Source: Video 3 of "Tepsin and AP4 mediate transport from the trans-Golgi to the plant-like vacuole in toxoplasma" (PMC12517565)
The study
The authors examine TgTEP, a Toxoplasma gondii protein with an ENTH domain that came out of an earlier screen for altered actin patterns. They tag it, delete it conditionally, and test how it relates to membrane trafficking, actin filaments and the motor myosin F.

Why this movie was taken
It tests whether TgTEP behaviour depends on Formin-2 (FRM2), a known actin regulator. Live intracellular parasites carry a floxed FRM2 gene (LoxP-FRM2), which rapamycin excises, and endogenously Halo-tagged TgTEP (shown in grey; brighter means more TgTEP). Two panels, each showing a group of parasites: left, 0 nM rapamycin (not induced); right, 50 nM rapamycin for 72 h (induced). These are different fields, not the same parasites before and after. Widefield microscopy, 100x objective. The caption gives one frame every 1.39 s, played at 7 frames per second; the methods give 0.8 s for this line, so the interval is uncertain. No clock is printed. Each panel has a scale bar, but its length is not labelled in the frames.

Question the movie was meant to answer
Where is the TgTEP signal and how does it move over time in parasites with and without induced FRM2 deletion?

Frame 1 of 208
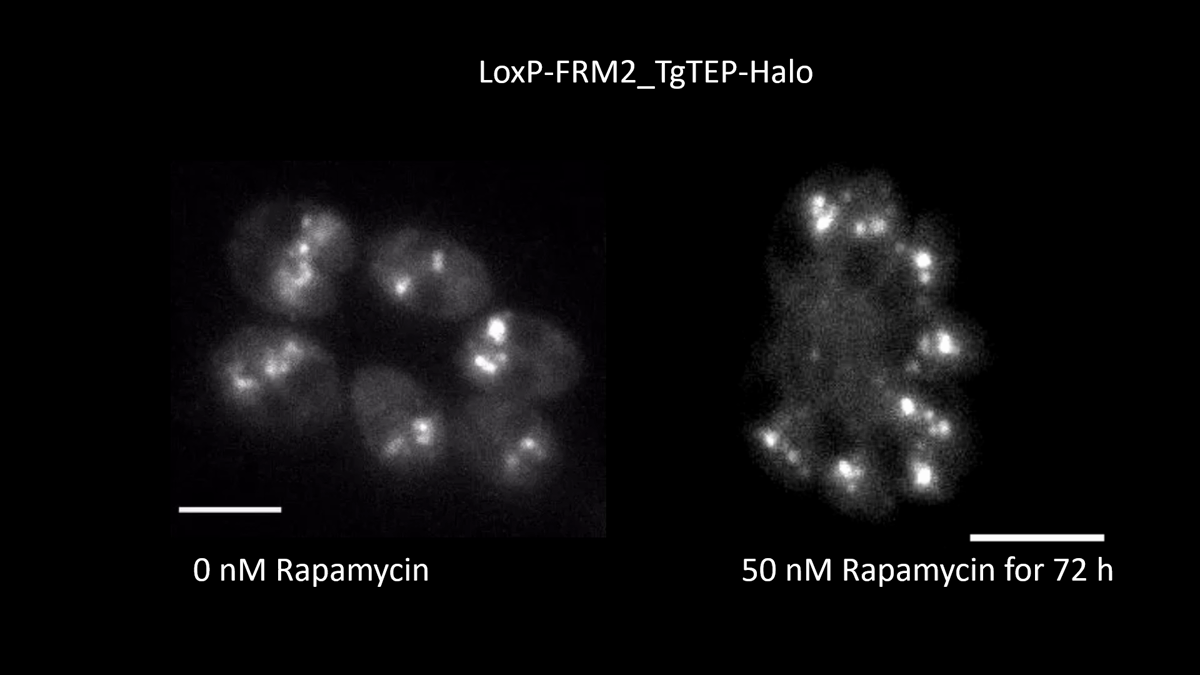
These are Toxoplasma tachyzoites living inside host cells, where they normally divide within a parasitophorous vacuole. ENTH domains in other eukaryotes bind phosphoinositides and help clathrin adaptors build vesicles, so TgTEP probably sits on Golgi or post-Golgi membranes, though no organelle marker is shown here. From other work, FRM2 nucleates actin near the Golgi and apicoplast, and myosin F uses such filaments to move and position organelles and vesicles. Excising FRM2 therefore asks whether TgTEP compartments need this actin to hold their place, stay together or move.

At the start, TgTEP is concentrated in a few compact foci per parasite over a faint, diffuse haze that may be a cytosolic pool. In the uninduced group, six cell outlines each contain two or more foci, often touching or strung into short clusters. In the rapamycin-treated group, TgTEP still gathers into bright foci, mostly around the group's periphery, with a few dim specks further in. If this is a rosette, with apical ends facing outward, the foci lie toward the apical side, but individual outlines are too blurred to be sure. FRM2 loss, assuming excision worked, has thus not abolished TgTEP's punctate recruitment. Brightness and layout cannot be compared directly between different fields, and one frame says nothing yet about motion.

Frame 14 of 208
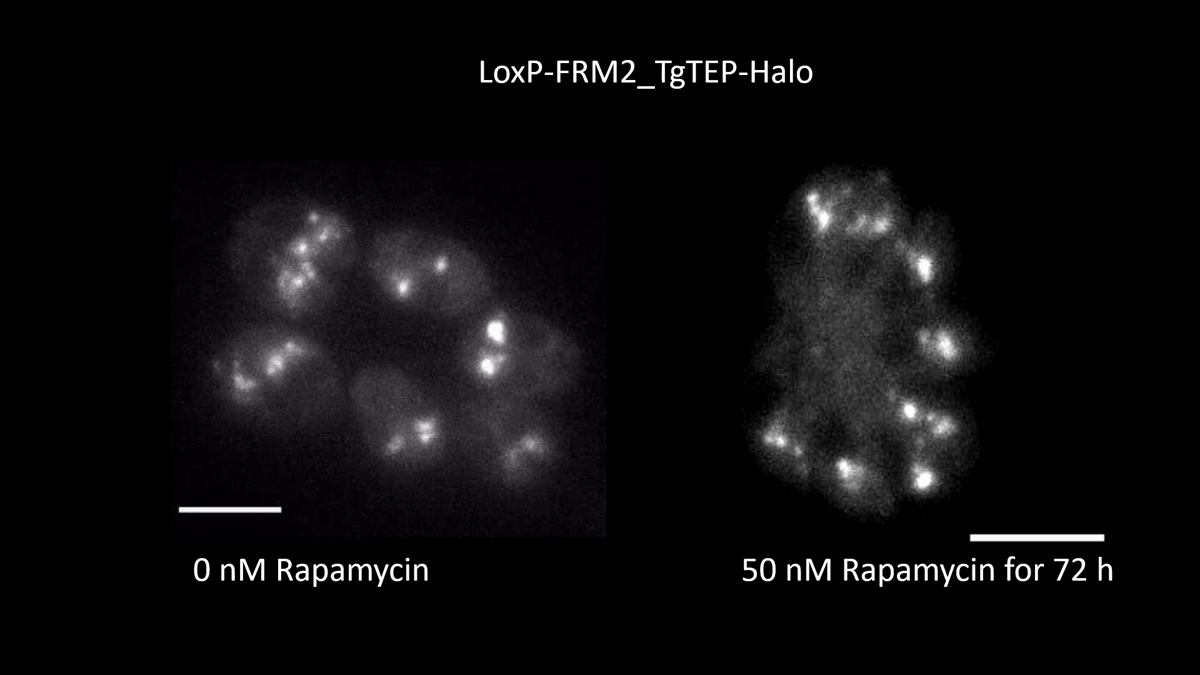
The TgTEP compartments keep their places in both groups but change shape within their clusters. Each acquired image is held for about six frames, so these 13 frames span only two imaging steps, roughly 1.6 to 2.8 s if no acquisitions were dropped. This suggests anchored membranes, probably Golgi or post-Golgi, whose subdomains or neighbouring vesicles shift locally within a second or two. Without rapamycin, the paired lower foci of the rightmost parasite draw into one compact spot, while the isolated pair in the upper middle parasite barely moves.

In the rapamycin-treated group, two touching foci on the upper right flank become one elongated body, a nearby pair at the top loses its crisp separation, and a dim speck beside the middle-right cluster moves closer to it and is lost from view. Fusion, close approach or movement in depth could each explain these changes in widefield. Short-range remodelling therefore persists after induction, perhaps through thermal motion or FRM2-independent forces. No long directed run is evident in either group, but two steps are too few to expect one.

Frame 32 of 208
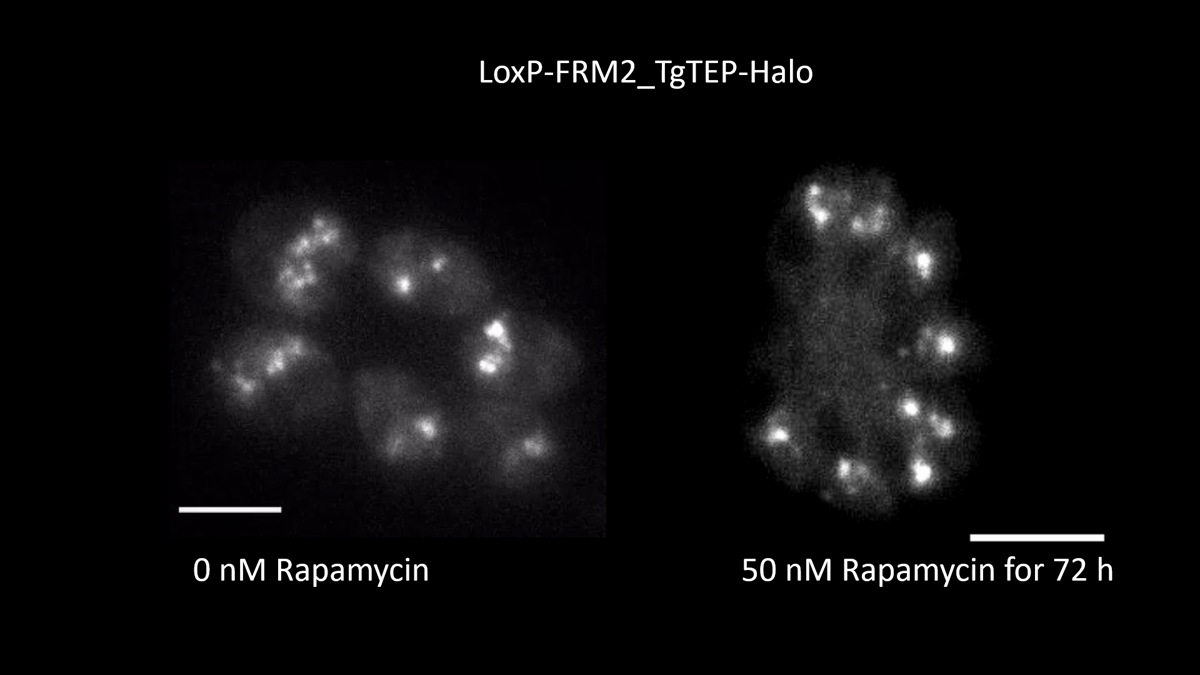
TgTEP compartments keep their stations in both groups while their parts rearrange over three imaging steps, roughly 2.4 to 4.2 s, which fits a tethered membrane system with mobile subdomains or closely attached vesicles. Without rapamycin, the two large foci of the rightmost parasite become linked by a curved TgTEP-positive bridge, and the close pair in the lower middle parasite condenses into one spot.

The clearest change after induction is at the lower left: a chain with a small outlying focus becomes a short bar, then one compact spot. A faint speck lies apart from the bar at frame 26 and is gone by frame 32, so part of the outlying material may have separated rather than drawn in. The upper pair of foci also becomes a curved, joined shape. Clustering therefore still occurs after rapamycin, so it probably does not strictly require FRM2, although fusion, crowding and rotation in depth look alike in widefield.

A dim speck also appears on the inner side of the middle-right cluster and is still there at the end, and another edges slightly inward from the inner lower-right cluster. They could be small TgTEP carriers, but their origin is not resolved, and no long directed run can be traced in either group.

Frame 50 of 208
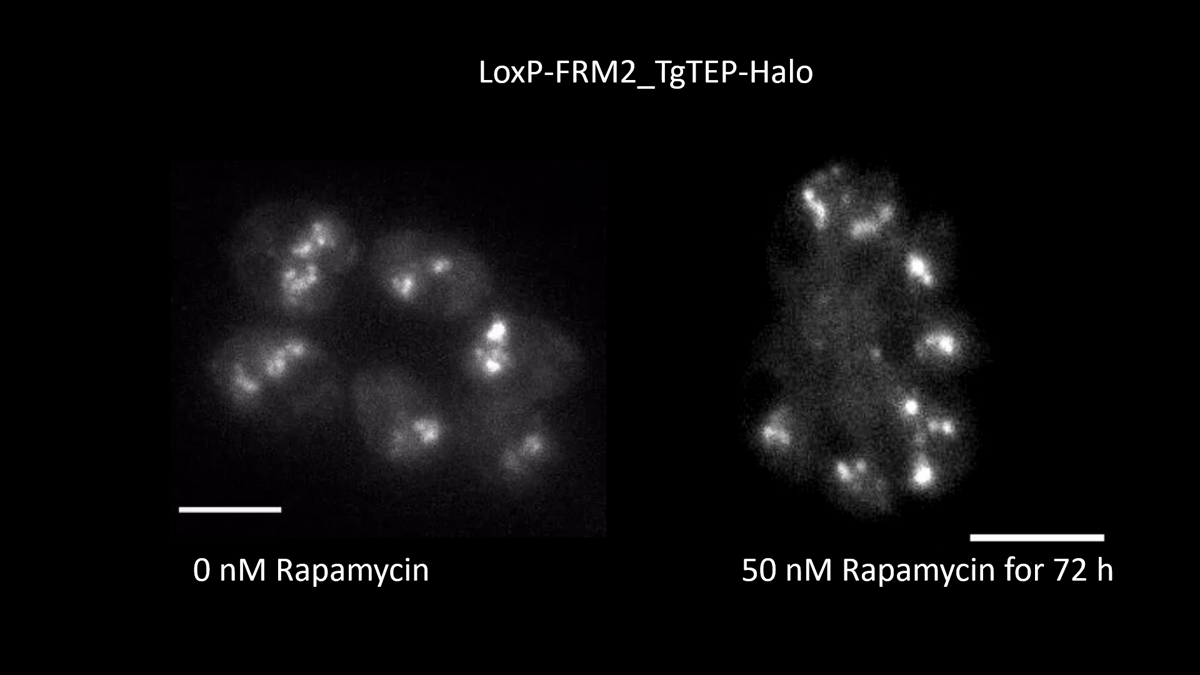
TgTEP compartments in both groups loosen and re-cluster without leaving their stations, over another 2.4 to 4.2 s. After induction, the compact lower-left spot opens into a dimmer, multi-lobed patch by frame 44 and stays open. Without rapamycin, the condensed spot in the lower middle parasite becomes lobed again, and the bridged lower focus of the rightmost parasite breaks into a small cluster. Such reversals make lasting fusion less likely for those earlier condensations; crowding, bending or rotation of a multi-part membrane fits better.

In the induced group, the middle-right cluster briefly puts out a thin, curved TgTEP-positive process at frame 38, gone by frame 44, perhaps a membrane tubule. A dim speck lies just beyond its tip at frame 38. If it is the same one, it lies farther inward by frame 44, about a sixth of the scale bar in one imaging step, and then stays put. That could be a carrier released from the tip, but one step cannot separate a short directed movement from diffusion. Local membrane dynamics thus continue after induction, although FRM2 loss is not verified in these cells.

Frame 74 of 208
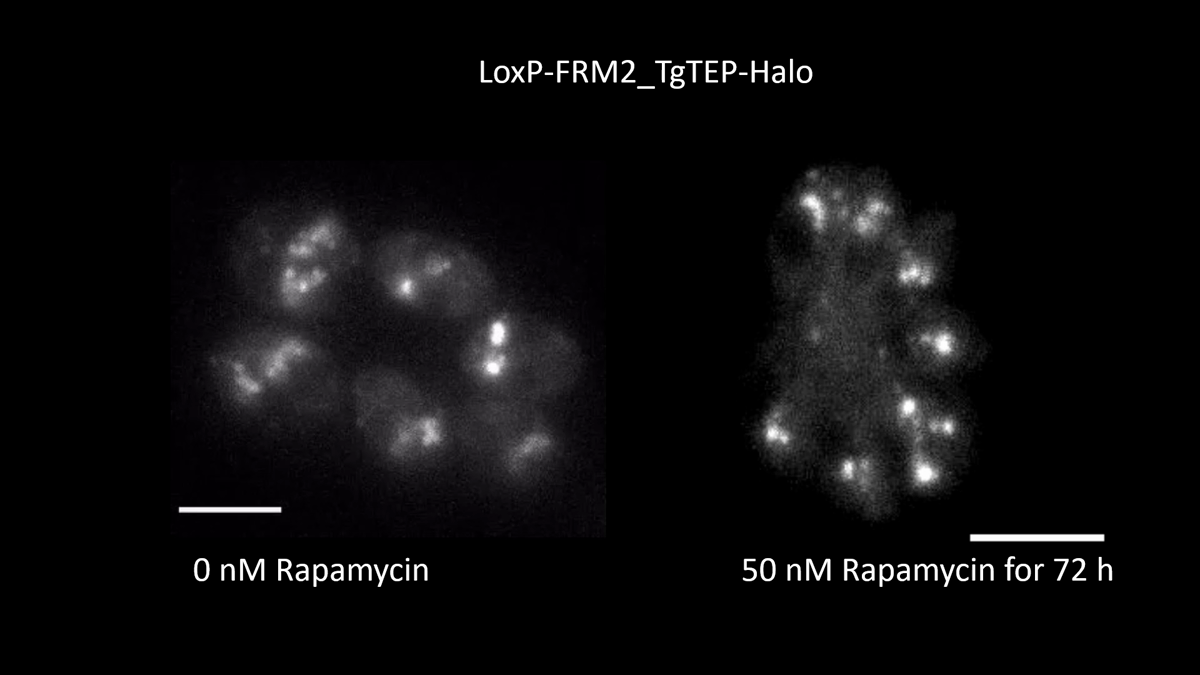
TgTEP membranes keep reshaping around fixed stations in both groups over four imaging steps, roughly 3.2 to 5.6 s. After induction, the lower-left patch gathers into one bright spot by frame 62, with a faint satellite beside it, sends out two faint arms by frame 70, and is two-lobed at frame 74. This second cycle of closing and opening favours a flexible, multi-part membrane over stable fusion. The upper-right flank body turns, then spreads into several lobes, while the neighbouring curved bar at the top separates into two lobes and rejoins as a broader patch.

The lower-right foci stay distinct but joined by faint TgTEP-positive links, possibly tubules or rows of unresolved vesicles. Two dim inner specks barely travel and both are still present at the end, so they behave like held or slowly diffusing material.

Without rapamycin, the rightmost parasite's lower cluster re-compacts by frame 58 and stays so, and the lower-right parasite's foci merge into a bar. Neither group shows a traceable long run, so no motility difference attributable to FRM2 is evident yet.

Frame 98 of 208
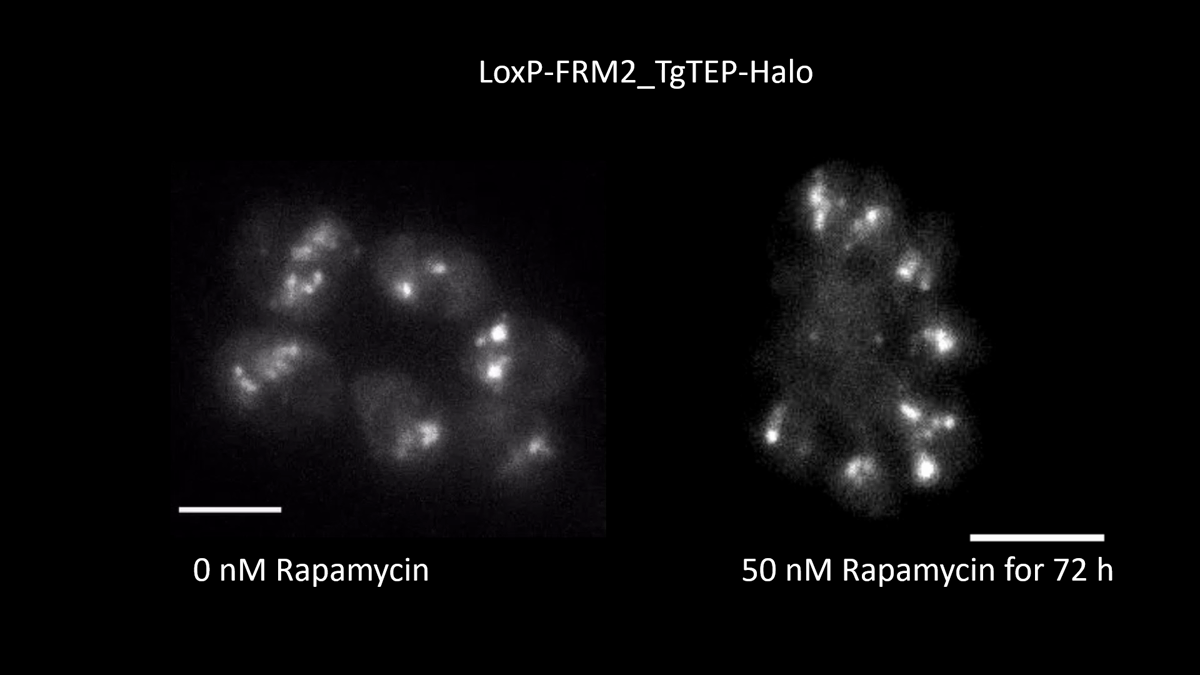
TgTEP membranes now appear to shed a small piece, a good candidate for carrier release. In the induced group, the lower-left cluster extends an arm by frame 82. By frame 86 its tip is a bead on a thin link, and by frame 94 a dim speck lies apart, barely discernible by frame 98. Tubule extension followed by fission would fit, although the link may only have dimmed or left focus. The whole sequence takes four imaging steps, about 3.2 to 5.6 s. From bead to separate speck it shifts by about a tenth of the scale bar, and then hardly moves, more like local drift than a motor-driven run.

The upper-right flank cluster pushes out a similar beaded process at frame 86 but draws it back by frame 94, so extension need not end in release. Of the two inner specks, the left stays in place while the right shifts by about a tenth of the scale bar.

Without rapamycin, the rightmost parasite's upper focus gains a small side focus, while larger clusters hold station. In other work, Rab6-positive post-Golgi membranes of this parasite also extend tubules and bud vesicles from their tips (PMC7880465). Budding-like remodelling therefore seems possible after induction, probably without FRM2 if excision worked.

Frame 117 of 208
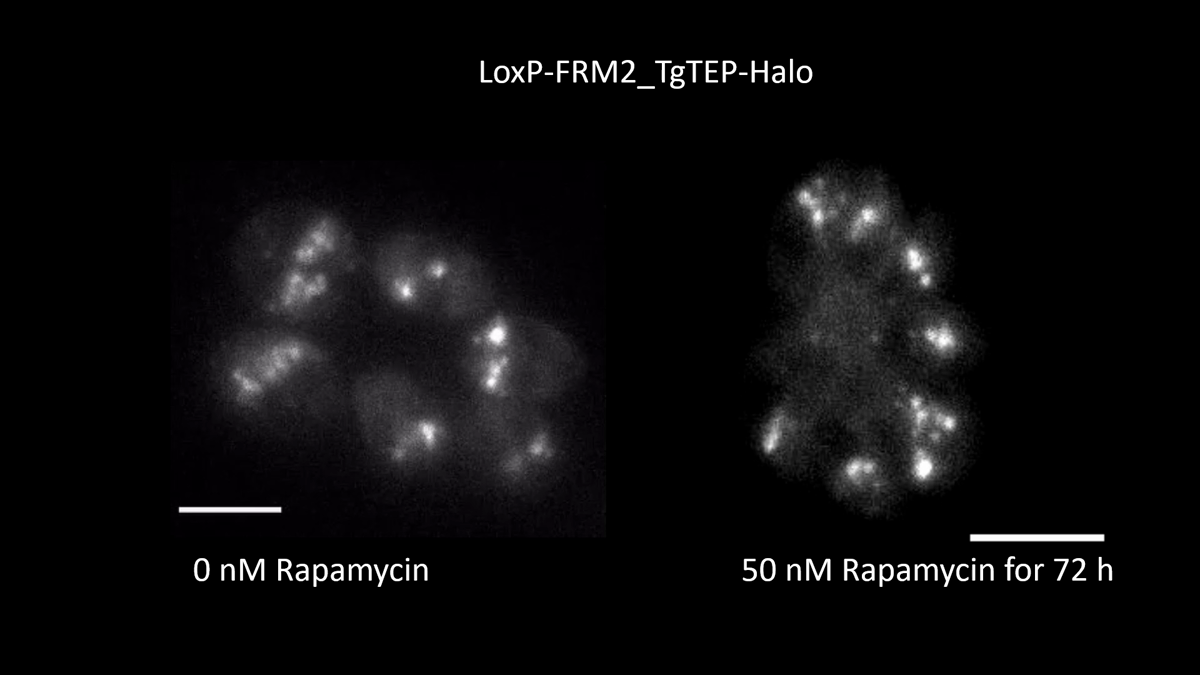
TgTEP membranes in both groups now shift from compact or bar-like shapes toward strings of beads, still at fixed stations, over three imaging steps, about 2.4 to 4.2 s. After induction, the inner bar of the lower-right cluster holds through frame 111, then resolves into several small foci by frame 117. The upper-right flank cluster tightens by frame 107, lengthens into a chain by 111, and ends as a bright body with a distinct bead beside it. At the top, the left bar branches into a Y, then becomes two main foci. Beading could reflect tubules constricting or attached vesicles spreading apart; fission is not shown.

The candidate carrier from the lower-left cluster stays almost in place through frame 111 and is lost from view by 117, so it still gives no sign of motor-driven transport.

Without rapamycin, the rightmost parasite's lower focus also opens into a lobed string, and a small bud shows at its lower rim by frame 117. This local remodelling therefore occurs in both conditions and probably does not need FRM2, if excision worked.

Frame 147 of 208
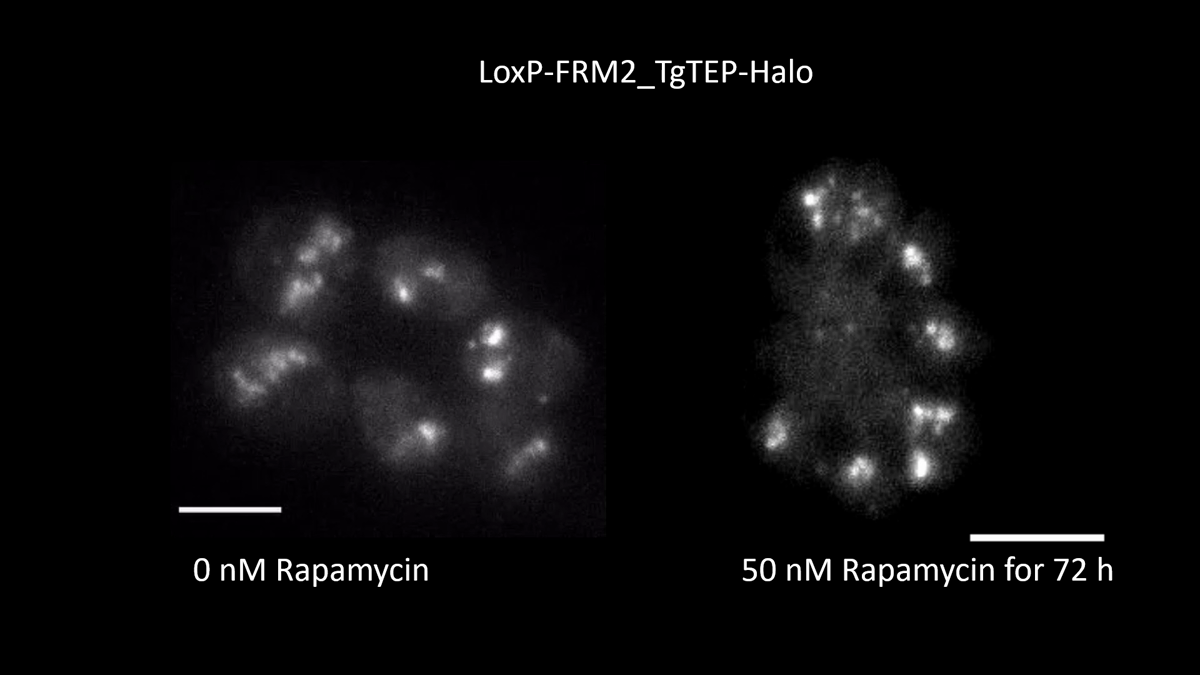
A small TgTEP carrier makes the first traceable run, in the uninduced group. The bud at the lower rim of the rightmost parasite's lower cluster becomes a separate speck by frame 123, travels almost straight along the border with the lower-right parasite until frame 141, and is still there at frame 147. It covers about a third of the scale bar in three imaging steps, roughly 2.4 to 4.2 s. Motor-driven movement on a filament fits, since other post-Golgi vesicles in this parasite make actin-dependent runs (PMC7880465), but diffusion confined along the cell edge is not excluded. A second speck comes off the same parasite's upper focus by frame 147.

After induction, the right inner speck shifts by about a fifth of the scale bar toward the left one between frames 123 and 147, while the left one stays put. Material there is thus not immobile, although this path is shorter and less straight.

Neighbouring parasites remodel out of step. The lower-right parasites' foci form a loose ring by frame 127, then a lobed bar; the right-hand cluster at the top breaks into several dim foci; the lower-left bar spreads into a patch. The bead beside the upper-right flank body closes up, separates and ends as a tail, so it was probably tethered. One run in one uninduced parasite does not establish an FRM2-dependent difference.

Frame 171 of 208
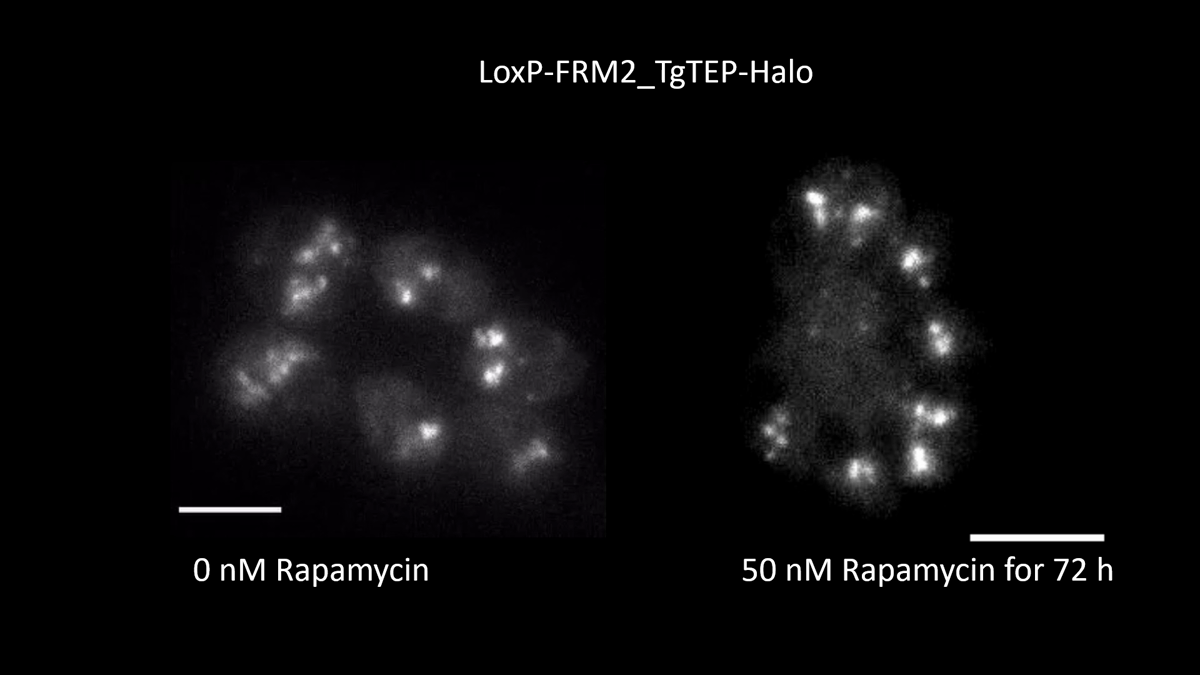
TgTEP membranes in the induced group again gather and disperse out of step over four imaging steps, roughly 3.2 to 5.6 s, and dispersal now goes furthest at the lower left. There the broad patch resolves into a short string of separate beads by frame 159 and keeps that form to frame 171. A beaded tubule or a loosened vesicle cluster would both fit, and since the beads stay together, something probably still tethers them. Meanwhile the scattered right-hand foci at the top regroup by frame 155 and end as one bright focus with a faint tail. The upper-right flank body's tail becomes a distinct bead by frame 159 but remains close by, which again favours tethering over release. The right inner speck moves about a tenth of the scale bar back outward, so its inward shift was not sustained.

Without rapamycin, the speck beside the rightmost parasite's upper focus stays apart until frame 159, then touches it by 165 and is replaced by a two-lobed body, probably by joining it. The speck on its lower border turns back toward the lower cluster by frame 159, along the same line, then pauses. A reversal on one line fits bidirectional transport, though confined diffusion remains possible. Gathering and dispersal therefore persist after induction, probably without FRM2 if excision worked.

